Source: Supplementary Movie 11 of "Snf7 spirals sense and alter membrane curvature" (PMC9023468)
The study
The authors use high-speed atomic force microscopy (HS-AFM) to watch purified budding yeast Snf7 assemble into filaments and spirals on artificial lipid bilayers, and vary the support beneath the bilayer: flat and rigid, nanopatterned, or soft.

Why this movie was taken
It belongs to the soft-support experiments. A DOPC/DOPS (6:4) bilayer lies on a flat film of PDMS, a soft silicone about 10 µm thick, and Snf7 is added to about 3 µM. No cells and no fluorescent markers are present; grey level reports surface height (normally brighter is higher, though the scale is not given). The ring-patterned structures are Snf7 spirals. Two panels show the same area; the right one looks smoother, probably filtered or averaged, but the paper does not say. The printed clock runs from 0 to 568 s. Scale bar 100 nm.

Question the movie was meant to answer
What, if anything, happens over time to the size, spacing and number of Snf7 spirals on a membrane with a soft support?

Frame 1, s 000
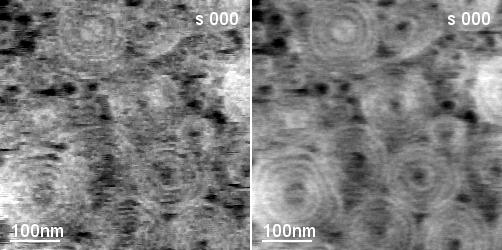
Purified Snf7, the main filament-forming subunit of yeast ESCRT-III, has already assembled on the bilayer when the clock starts. In cells, ESCRT-III polymers shape and cut membrane necks, as in vesicle budding into endosomes. Snf7 binds negatively charged lipids, here supplied by DOPS, and polymerises into filaments that prefer a particular curvature. From other work, a filament coiling into a spiral is thought to bend too tightly in the inner turns and too little in the outer ones, storing elastic energy like a watch spring. A rigid support resists release of that energy through membrane bending; soft PDMS may yield, so this experiment asks whether the spirals then reorganise.

At this moment the membrane carries roughly ten spirals, crowded but not uniform. They range from a small ring about 70 nm across to multi-turn spirals of about 130–170 nm, with turns resolved best in the smoother panel. Several neighbours touch, while low pockets between them are probably membrane with little or no polymer. Most centres are low, but one large spiral has a raised centre. Another large spiral and a patch at the field's edge sit higher overall, which could mean lifted membrane or simply uneven PDMS; one frame cannot tell.

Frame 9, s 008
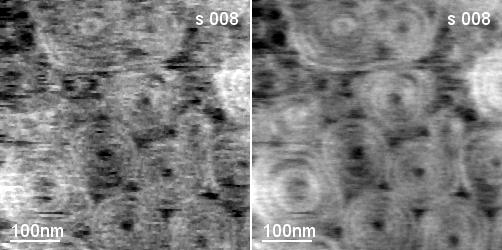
The Snf7 spirals are rearranging where they touch, while most of their centres stay put. The large spiral with the raised centre and its neighbour now share a continuous curved outer boundary about 300 nm across. The filaments in it could be outer turns that have grown or slid around both spirals, or new polymer added from solution; these images cannot separate the two.

Elsewhere the polymer seems to be packing more tightly. The small ring has lost its round outline and looks squeezed into a narrow strip between larger neighbours, beside a nearly straight filament or bundle. Small triangular gaps are left where several spirals meet, as expected when round, flexible coils press together. One low area I took as probably sparse membrane now looks like the low centre of a spiral roughly 120 nm wide, with arcs around it. The highest spiral and the raised edge patch persist, so eight seconds gives no clear sign of membrane bending.

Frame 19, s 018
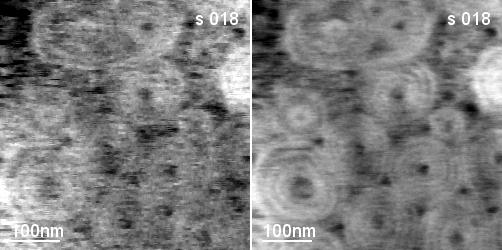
The Snf7 layer is turning over locally: one spiral is taking shape while another nearby loses its order. Just above the large, high spiral, a diffuse raised patch condenses within a few seconds and then resolves into a small ring inside a fainter outer one, about 90–100 nm across in all. This could be new polymerisation, or filament already there settling into a coil. Next to it, the spiral with the low centre fades into featureless, slightly lower membrane, so its filaments have probably come off or become too mobile for the tip to resolve.

The small ring I described as squeezed is round again, about 65 nm wide, and the straight filament beside it is gone, so that deformation was brief and reversible, as expected of flexible coils. The joined pair briefly looks like two lobes with a gap between them, then again lies within one smooth oval, so their shared boundary is still shifting. The raised edge patch has not moved.

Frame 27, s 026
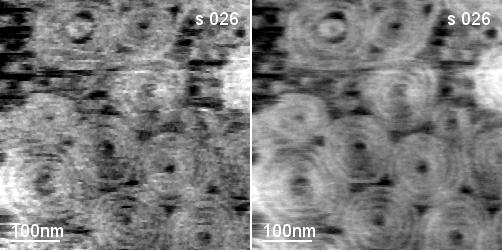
The Snf7 spirals are filling the remaining space and pressing into a more close-packed array. The spiral that had faded is back by about 21 s around its low centre, and now spans roughly 130 nm, with several turns on one side and a patchy, low interior. This corrects my last note: its filaments probably had not come off but had become too mobile, or too poorly tracked by the tip, to resolve. The recently formed spiral beside it has widened to about 120 nm and exchanged its raised ring for a small central pit, consistent with added or rearranged turns.

The joined pair separates into two sets of turns, though some outer arcs still run around the second spiral. Its raised centre now stands as a roughly 50 nm dome partly edged by a low moat, perhaps bulged membrane or trapped protein. The small ring has lost its closed outline again as turns appear beside it. Contrast also sharpened, so the deeper gaps alone do not prove compaction.

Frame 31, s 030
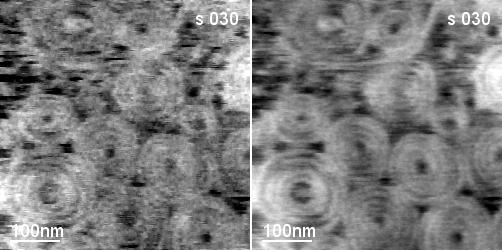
The large, high Snf7 spiral slides about 8 nm away from the spiral above it. That spiral and the other neighbouring centres hold still to within about 2 nm, so this is movement within the layer rather than stage drift. As it moves, its previously blurred turns resolve into nearly complete rings around a low centre, and low pockets open along the contact it left. A whole coil can therefore shift on the fluid bilayer, probably as pressure from its neighbours or the lie of its outer turns changes; the clearer turns suggest less motion or better tip tracking, not necessarily new polymer.

In the joined pair, the moat around the dome fills in step by step and the dome becomes a faint patch. That argues against a stable membrane bulge and fits loose inner filaments or protein settling, though a small membrane relaxation would look similar. Their shared outer bundle persists. The small ring closes again, about 65 nm wide, so it survives repeated crowding. Spiral number is essentially unchanged.

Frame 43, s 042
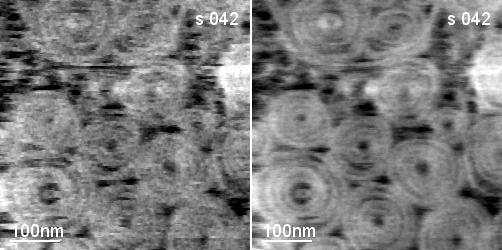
The Snf7 coils are becoming better ordered without a lasting gain in number. The spiral that faded and returned had a low, patchy interior, stretched lengthwise until about 36 s; by 38–42 s it is a rounder coil roughly 120 nm wide with turns around a small pit. Below it, a blurred coil also shows nearly complete turns. Filaments probably fill in or become less mobile, though clearer tip tracking may contribute. The slit between the large, high spiral and the one above it narrows, while low pockets persist mainly at junctions between coils.

A ring about 45 nm across appears in the looser polymer near 36 s and loses its outline by 42 s, perhaps a small coil that failed to stabilise or was absorbed by its neighbour.

In the joined pair, individual turns separate from the shared outer bundle. The raised centre is clear again, so my argument against a membrane bulge was too strong: bulged membrane and trapped protein both remain possible.

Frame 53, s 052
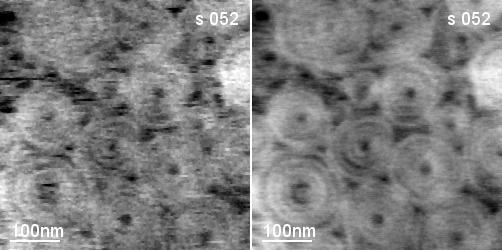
The Snf7 coils keep their places while polymer reorganises in the looser regions around them. The coil just beneath the joined pair had a crowded, poorly defined middle; from about 49 s it gains a clear central pit and by 52 s is a rounder set of turns about 125 nm wide. As it orders, the raised lump at its edge fades, and a small ring about 60–70 nm across emerges there by 50–52 s. The lump may have been loose filament that coiled, but new subunits from solution could also have built the ring, and it may not last.

In the joined pair, the raised centre is sharp until 47 s, then fades as the turns and shared outer arcs blur. Its repeated coming and going suggests a mobile or poorly tracked core, not a fixed bulge. The older small ring again loses its outline.

Low gaps become shallower and the loose polymer region looks fuller, suggesting added polymer, but contrast falls across the whole field, so this is not proof of growth.

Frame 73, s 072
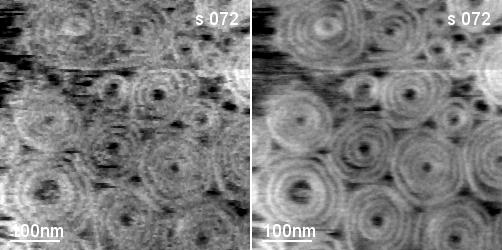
The Snf7 layer now reads as a close-packed array of coils, most of which were probably already present. Turns blur until about 62 s, then sharpen across the field by 69 s while large coil centres stay put; such simultaneous change points to better tip tracking rather than sudden assembly.

One change is more convincing: the low slit beneath the coil below the joined pair has shrunk to small corner gaps, even though sharper contrast should deepen it. Outer turns have probably grown or spread into it, pressing the coils together.

The small ring that emerged beside that coil persists. On its other side, the older small ring regains its outline from 65 s, about 65–70 nm wide; its central pit could be followed while the outline was lost, so it was never dismantled. Rings near 50 nm appear in looser polymer by the raised edge patch, suggesting that small coils occupy leftover space.

That patch briefly shows concentric arcs at 69 s, so it carries a Snf7 spiral; I was wrong to treat it as featureless, though its height remains unexplained.

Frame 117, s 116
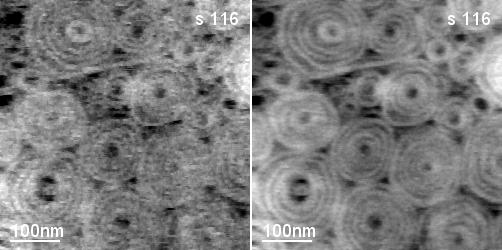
The Snf7 layer fills part of its open membrane with small coils, and one large coil changes its centre, while large coils mostly keep their places. The broad low area beside the joined pair breaks up into pits separated by polymer from about 87 s, and a ring roughly 50 nm across lies there at 116 s. Probably new or spreading filaments coil tightly where there is no room for a large spiral.

The slit beneath the coil below the joined pair has reopened, so that compaction was reversible. Just below the slit, a large coil loses its deep pit within about 4 s (102–106 s) and keeps a shallow centre, although pits in neighbouring coils stay deep. Filament may have filled the core, or an inner turn may have moved back into the plane of the spiral.

In the joined pair, the shared outer bundle straightens into a tangent running from the large spiral past its neighbour, as a stiff filament linking two coils should; a low slit opens under it. The small ring beside the next coil loses its outline as the raised lump returns, supporting exchange between loose and coiled filament.

A bar now divides the low centre of the large, high spiral, perhaps filament or trapped protein. General blurring near 101–109 s recovers.

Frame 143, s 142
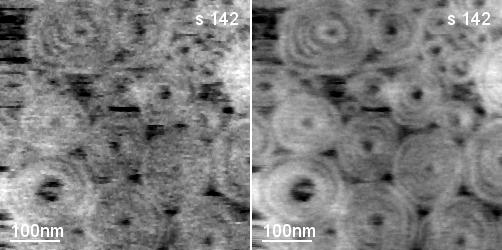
A new, larger Snf7 coil takes shape in the open membrane at the field's edge. The roughly 50 nm ring that lay there at 116 s loses its outline by 122–130 s; by 134 s a pit about 30 nm nearer the edge marks a coil roughly 80 nm wide, with arcs around it by 138–142 s. The small ring may have slid and gained turns, or a second coil may have wound up beside it.

The other large coils keep their approximate places, while the filaments linking and surrounding them stay mobile. The straight bundle running past the joined pair is last clear near 138 s; by 142 s a continuous line is no longer resolved and the large spiral's outer turns curve more around its own centre. The bundle may have detached or been drawn back into the coil, or the tip may track it poorly. Low pockets persist beneath, so gaps are still opening and closing.

Small coils remain the least stable: beside the raised edge patch, distinct rings give way from about 125 s to a mesh of small pits.

The large, high spiral keeps its divided centre, now rounder and wider. Streaking makes finer gap changes uncertain.

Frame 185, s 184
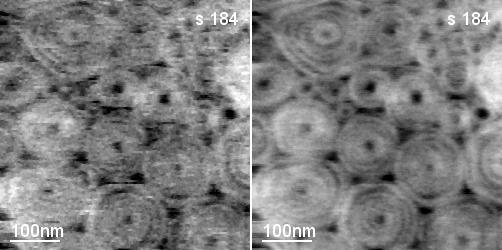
The Snf7 array changes at a coil centre and in open space. The large, high spiral loses its roughly 45 nm hollow: still deep and divided at 158 s, it turns shallow within about 6 s, and by 164–168 s a tiny ring stands inside it, leaving only a small pit by 184 s. Pits in neighbouring coils stay deep, so this is not lost contrast. Companion recordings from this study show single spirals on soft support switching reversibly between hollow and filled centres, described there as an inner turn leaving the plane. An inner turn returning to the plane would fit here; filament newly filling the core would look similar.

In the joined pair, the spiral with the raised centre goes from nearly round to a teardrop. From about 156 s its outer turns reach into low membrane at the field's edge and run nearly straight beside the new edge coil. Those turns may have grown outward or been squeezed into the free corner, while its inner turns stay rounder. The edge coil itself has widened to about 90–100 nm with several turns by 166–174 s, so the array has gained a coil.

The pocket beneath the pair breaks into small pits by 156 s. The small ring beside the raised lump regains a clear outline and deep pit by 177 s; it had only become disordered or unresolved.

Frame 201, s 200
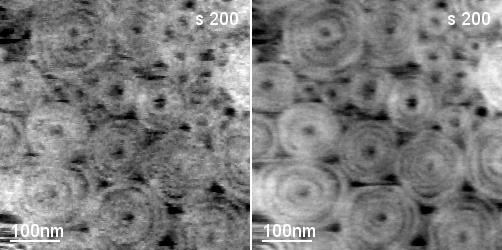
The Snf7 spiral that had spread into the field's edge draws back into a rounder coil. Its straight outer turns are still visible at 195 s; by 197–200 s the membrane beside it deepens and the spiral is nearly round, about 150 nm across. Filaments that prefer curvature probably recoiled once a contact or anchor gave way, although loss of outer subunits would look similar. Its raised centre, already a tiny ring around a shallow pit, keeps that form with a somewhat deeper pit, which favours tight inner turns over a simple membrane dome.

The large, high spiral keeps its filled core and shows clear turns down to a small pit, supporting filament rather than risen membrane there. Of the two deep-pitted coils below the joined pair, the one nearer the raised edge patch gains a complete round outline.

Beside that patch, the mesh resolves again into several rings roughly 35–60 nm wide from about 192 s. These small coils occupy leftover space but have proved unstable before; large coils neither multiply nor leave their places.

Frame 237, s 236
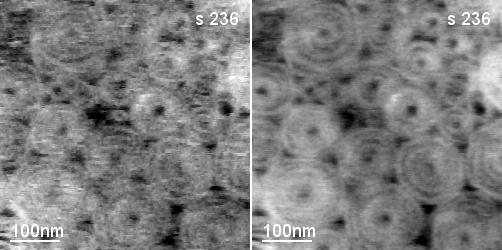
The Snf7 array moves its gaps as whole coils shift. A mid-sized coil in the middle of the array keeps clear, compact turns until about 224 s. Between 228 and 240 s its centre moves about 15 nm away from the deep-pitted coils above it, while most large neighbours move 5 nm or less. By 236 s its turns look loose and its pit is shallow. The slit on its far side has nearly closed, while a hollow roughly 45 nm wide opens on the side it left. The hollow deepens although contrast is low, so it is probably real. A slide of the whole coil explains both gaps, though some filament loss at the hollow is possible. This gap was also wide at 206 s and narrow in between, so the opening is reversible.

Beneath the joined pair, the low pocket gives way by 212 s to a small coil. It blurs, then stands out at 236 s about 75–90 nm across, with a gap now above it. A small neighbouring ring probably slid and gained turns, but new assembly is possible.

The large coils keep their number and places. Softer turns in several of them probably reflect poorer tip tracking.

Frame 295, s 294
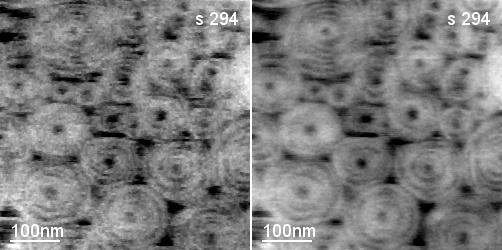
The Snf7 array fills the hollow beside the mid-sized coil with a small coil. The hollow breaks into pits by 246 s; by 294 s a ring about 60 nm wide with a deep pit occupies it. New polymer or displaced outer turns could both supply the filament. The mid-sized coil, loose at 236 s, regains round, compact turns and a deep pit, having shifted by roughly 15–20 nm. From about 284 s a low gap opens between it and its neighbour toward the raised edge patch, whose turns have drawn into a smaller, rounder coil. Tightening coils thus reopen membrane between them.

Just below the mid-sized coil, a large coil loses its deep pit between 255 and 265 s and does not regain it, so its core has probably filled too.

The straight bundle beneath the joined pair is clear again at 246–255 s, so it had not permanently detached, but it blurs later. The smaller partner's outline is lost by 294 s, where streaking limits certainty.

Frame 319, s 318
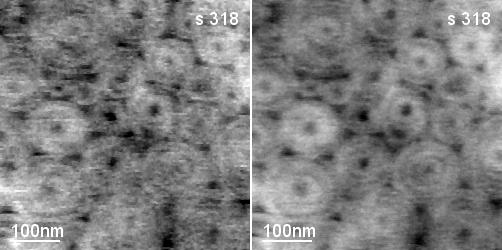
The large Snf7 coil below the coil beneath the joined pair regains outer turns, and its neighbour above gives way. That large coil had drawn in to about 110 nm by 284 s; between 302 and 314 s its turns spread again to about 130 nm around the same centre, which stays shallow.

The coil beneath the joined pair keeps its deep pit but looks smaller by 314–318 s, roughly 75–80 nm across, and its centre moves about 8 nm away from the widening coil. The slit between them spreads into a patch of pits, with a possible tiny ring at 318 s. The smaller coil may have given up outer turns that are recoiling there, perhaps under pressure from its neighbour; mobile turns that the tip no longer follows, or subunit loss followed by new assembly, would look similar.

Beside the raised edge patch, small, poorly ordered rings give way by 314–318 s to a clear coil about 75–80 nm wide, perhaps by merging or growth.

Farther from the patch, two corner gaps run together into one slit from about 302 s, as they had some 15–30 s earlier, so the large coils on either side touch only intermittently. Fainter turns elsewhere at 318 s may reflect poorer tip tracking.

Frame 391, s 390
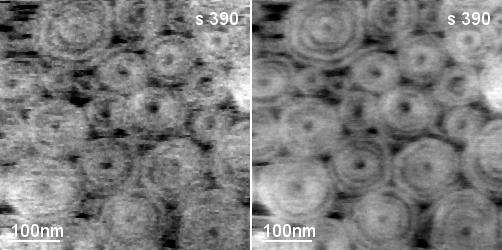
The Snf7 array orders small coils in the spaces between large ones. Between the joined pair and the coil beneath it, the small coil beside the raised lump had lost its outline by 318 s but not its pit. Turns around that pit show again from about 322 s, form a tilted oval by 354 s, and make a round coil about 95 nm wide by 390 s, up from about 70 nm when it was first clear. The same coil has therefore widened; loose filament probably wound onto it, though added subunits could also have done so. Nearby, toward the raised edge patch, a diffuse disc gains a hollow by 350 s and becomes a ring about 75 nm wide by 378–390 s.

The coil beneath the joined pair is wide again, about 100 nm, and the pitted patch beside it is reduced to thin slits. My suggested shedding was therefore reversible, or partly poor tip tracking. The large coil below it, faceted around 354–378 s as if pressed by other coils, becomes rounder as low gaps open around it. Sharper turns everywhere at 354 and 390 s partly reflect better tracking.

Tiny rings below the joined pair, clear at 354 s, lose definition again. Large coils keep their places; space is gained mainly by ordering and widening small coils between them.

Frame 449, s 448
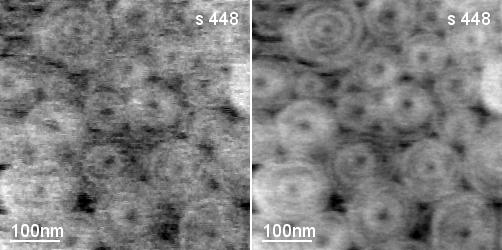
Some Snf7 coils in the array tighten and separate, and at least one loses its outer turns. By 419 s several large coils are rounder, with deeper gaps at their junctions, as when each filament draws toward its preferred curvature. The mid-sized coil beside the large, high spiral then changes most: around 419–429 s a low moat parts its inner turns from an outer ring, and from 438 s only a core about 80 nm across is clear, down from roughly 120 nm. Its outer filament probably came off or became mobile, though turns also blur across the field, so poor tip tracking may contribute. The gap bordering this coil, the high spiral and the coil below deepens despite falling contrast, which suggests polymer really left it.

Centres change too. The large coil below the coil beneath the joined pair shows a distinct pit at 416–422 s, shallow again by 434 s. The large coil beneath the shrunken one, whose core filled after 254 s, opens its pit steadily from about 428 to 450 s, even as contrast falls. Core filling is therefore not permanent, as expected if an inner turn can leave the plane and return, although filament loss from the core is possible. Large coils neither multiply nor leave their places.

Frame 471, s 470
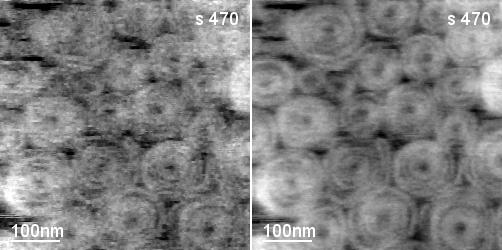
The shrunken, mid-sized Snf7 coil beside the large, high spiral regains its outer turns. Arcs reappear first on the side toward the large coil below the coil beneath the joined pair, by 452 s. By 470 s loose turns span roughly 120–130 nm and the deep pit is nearly gone. The roughly 40 nm gap beneath it shrinks from 455 s and has filled by 470 s, although other gaps stay deep. My suggestion that its outer filament came off now looks weaker: much of it may have stayed on the membrane, mobile and unresolved, though regrowth from solution would look similar. The pit of the coil below grows shallower.

By contrast, the large coil below the coil beneath the joined pair tightens around a clear pit. Along its far side, a small coil still round near 455 s becomes a narrow loop with nearly straight filaments flanking a slit by 470 s, probably stretched or partly unwound between larger neighbours.

The high spiral's outer flank rises from 455 s, but scan streaks there leave membrane lifting uncertain. Large coils keep their number.

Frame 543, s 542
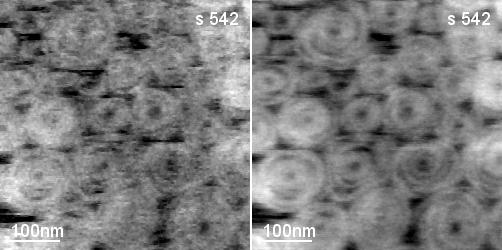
The Snf7 coils keep exchanging filament between wound and loose states, without adding large spirals. The mid-sized coil that shrank and recovered repeats its cycle: loose and wide until 506 s, it shows a low moat around its core by 530 s and is about 80–90 nm across around a clear pit at 542 s. This supports mobile outer turns rather than permanent loss, although detachment and regrowth remain possible.

The stretched loop beside the large coil below the coil beneath the joined pair gives way to a small closed ring by 506 s, probably recoiling, then becomes indistinct as the large coil's outer arcs spread over the former slit. The small coil that filled the mid-sized coil's hollow is now round and deep-pitted, about 75–80 nm wide.

The small coil that had widened beneath the joined pair by 390 s sends a straight tail into low membrane at 506–530 s, as if an outer turn had partly unwound. The high spiral's flank is less raised and its turns are clear, so that rise was not lasting membrane lifting.

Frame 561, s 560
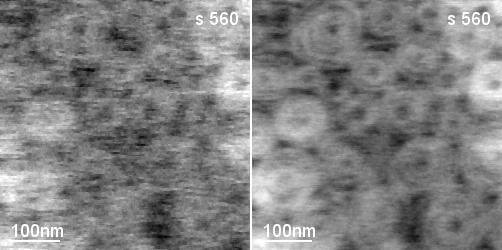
The Snf7 array keeps its large coils in place while polymer thins or loosens at some junctions between them. Turns blur across the field from 551 s, so most lost detail, including the high spiral's inner rings and the fading of the two deep-pitted coils near the middle, probably reflects poorer tip tracking, not disassembly.

Two gaps stand out because they broaden as contrast falls. The slit between two large coils farthest from the joined pair becomes a trough about 45 nm wide by 554 s and stays open. The thin slits between the coil beneath the joined pair and the large coils below it spread into a low patch by 560 s. Outer turns have probably drawn back or become mobile there, though subunit loss is possible.

The raised edge patch now clearly carries a round coil about 100 nm across with a central pit, confirming a spiral there. The mid-sized coil that cycled in width loses its outline again, but the blur prevents calling this another loosening. Large coils do not multiply.

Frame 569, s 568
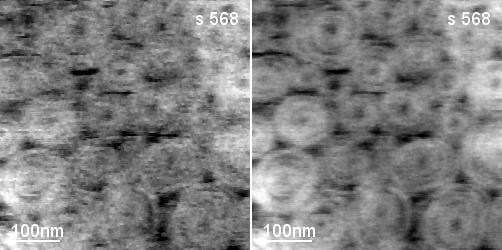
The Snf7 coils end the movie as a crowded array in which the large coils have kept their places. Their turns sharpen again from 563 s, and the large coil beyond the trough shows concentric turns out to about 135 nm around a clear pit. That coil had been blurred rather than disassembled.

The trough narrows from about 45 to 25–30 nm as outer arcs reappear along the coil on its other side, and the low patch under the coil beneath the joined pair shrinks to slits. The thinning I described at 560 s was therefore brief filament loosening or partly poor tracking, not lasting subunit loss. A ring about 50 nm across below the raised edge patch is clear at 563–565 s, then softens. The mid-sized coil that cycled in width stays poorly defined.

Over the recording the array has become denser: resolved coils rose from about 11 to 21 by 390 s and their mean width fell from about 130 nm at 42 s to about 100 nm, as small coils appeared and widened in the gaps and several large ones narrowed. Large spirals did not multiply. Mobile outer turns that let neighbours adjust probably drive this; this movie alone has no rigid control.

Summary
Snf7 polymerises on DOPS-containing membrane into filaments that wind into spirals, and on this soft support the spirals rearrange into a denser array. At 0 s roughly ten coils are resolved among loose polymer and open membrane. By 42 s the coils are rounder and closely packed, and one outer bundle wraps two spirals; the bundle later straightens (116 s) and fades or returns several times. Coils form and widen in the gaps: one at the field's edge reaches about 90–100 nm by 174 s, others appear beside the raised patch from 212 s, and a ring first clear near 52–72 s widens from about 70 to 95 nm by 390 s. Whole coils can slide by 8–20 nm. Centres switch too: one large coil loses its pit at 102–106 s, the high spiral its hollow at 158–164 s, and another large coil its pit from 254 s, reopening it from 428 s. One spiral spreads into a teardrop and recoils by 200 s. From 419 to 542 s, one coil appears to lose, regain and again lose its outer turns. Filament rearrangement and subunit exchange with solution could both contribute, and these images cannot separate them.

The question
Number rises, size falls and spacing shortens. Resolved coils increase from 11 at 1 s to 17 at 184 s and 21 at 390–542 s; better resolution inflates this somewhat. Their mean width falls from about 130 nm at 42 s to 116 nm at 184 s, 104 nm at 390 s and 97 nm at 542 s, and the mean distance to the nearest neighbour from about 125 to 95–100 nm. Most of this comes from small coils inserted in the gaps, but some large coils also narrow: the high spiral from about 170 to 150 nm at 390 s and 140 nm at 542 s, and the coil beneath the joined pair from about 125 to 100 nm. Large coils do not multiply or grow steadily; those of at least 110 nm fall from about ten at 42 s to eight at 390 s. Outlines were fitted by eye, some are cut by the field's edge, and blur at 568 s prevents a final count. In a companion movie on a flat rigid support, one spiral instead widens from about 115 to 170 nm, but that is one spiral in a different field, so softness is not proven as the cause.

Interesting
1. One coil's outer turns come and go around a persistent core (438, 470 and 542 s). Inner turns may be held more firmly than outer ones. Confidence is moderate, since tip tracking also varies. Washing out free Snf7 and imaging at several tip forces would test whether turns regrow without subunits or are displaced by the tip.

2. Spiral centres switch between hollow and filled within about 4–10 s, and can reopen more slowly. Companion movies on soft support show the same two states, described as an inner turn leaving the plane, so an inner turn moving in and out of plane is a good candidate; a tiny ring appears inside the high spiral's core as it fills. Confidence is moderate. Calibrated height profiles across the centre would separate this from filament filling the core.

3. A filament bundle wraps two spirals (42 s) and later runs straight past them. Shared outer filaments might transmit tension or let polymer pass between coils. The link is well supported, but transfer is speculative. Cutting the bundle with the tip would show whether both coils recoil; similar measurements on mica would test the support's role.

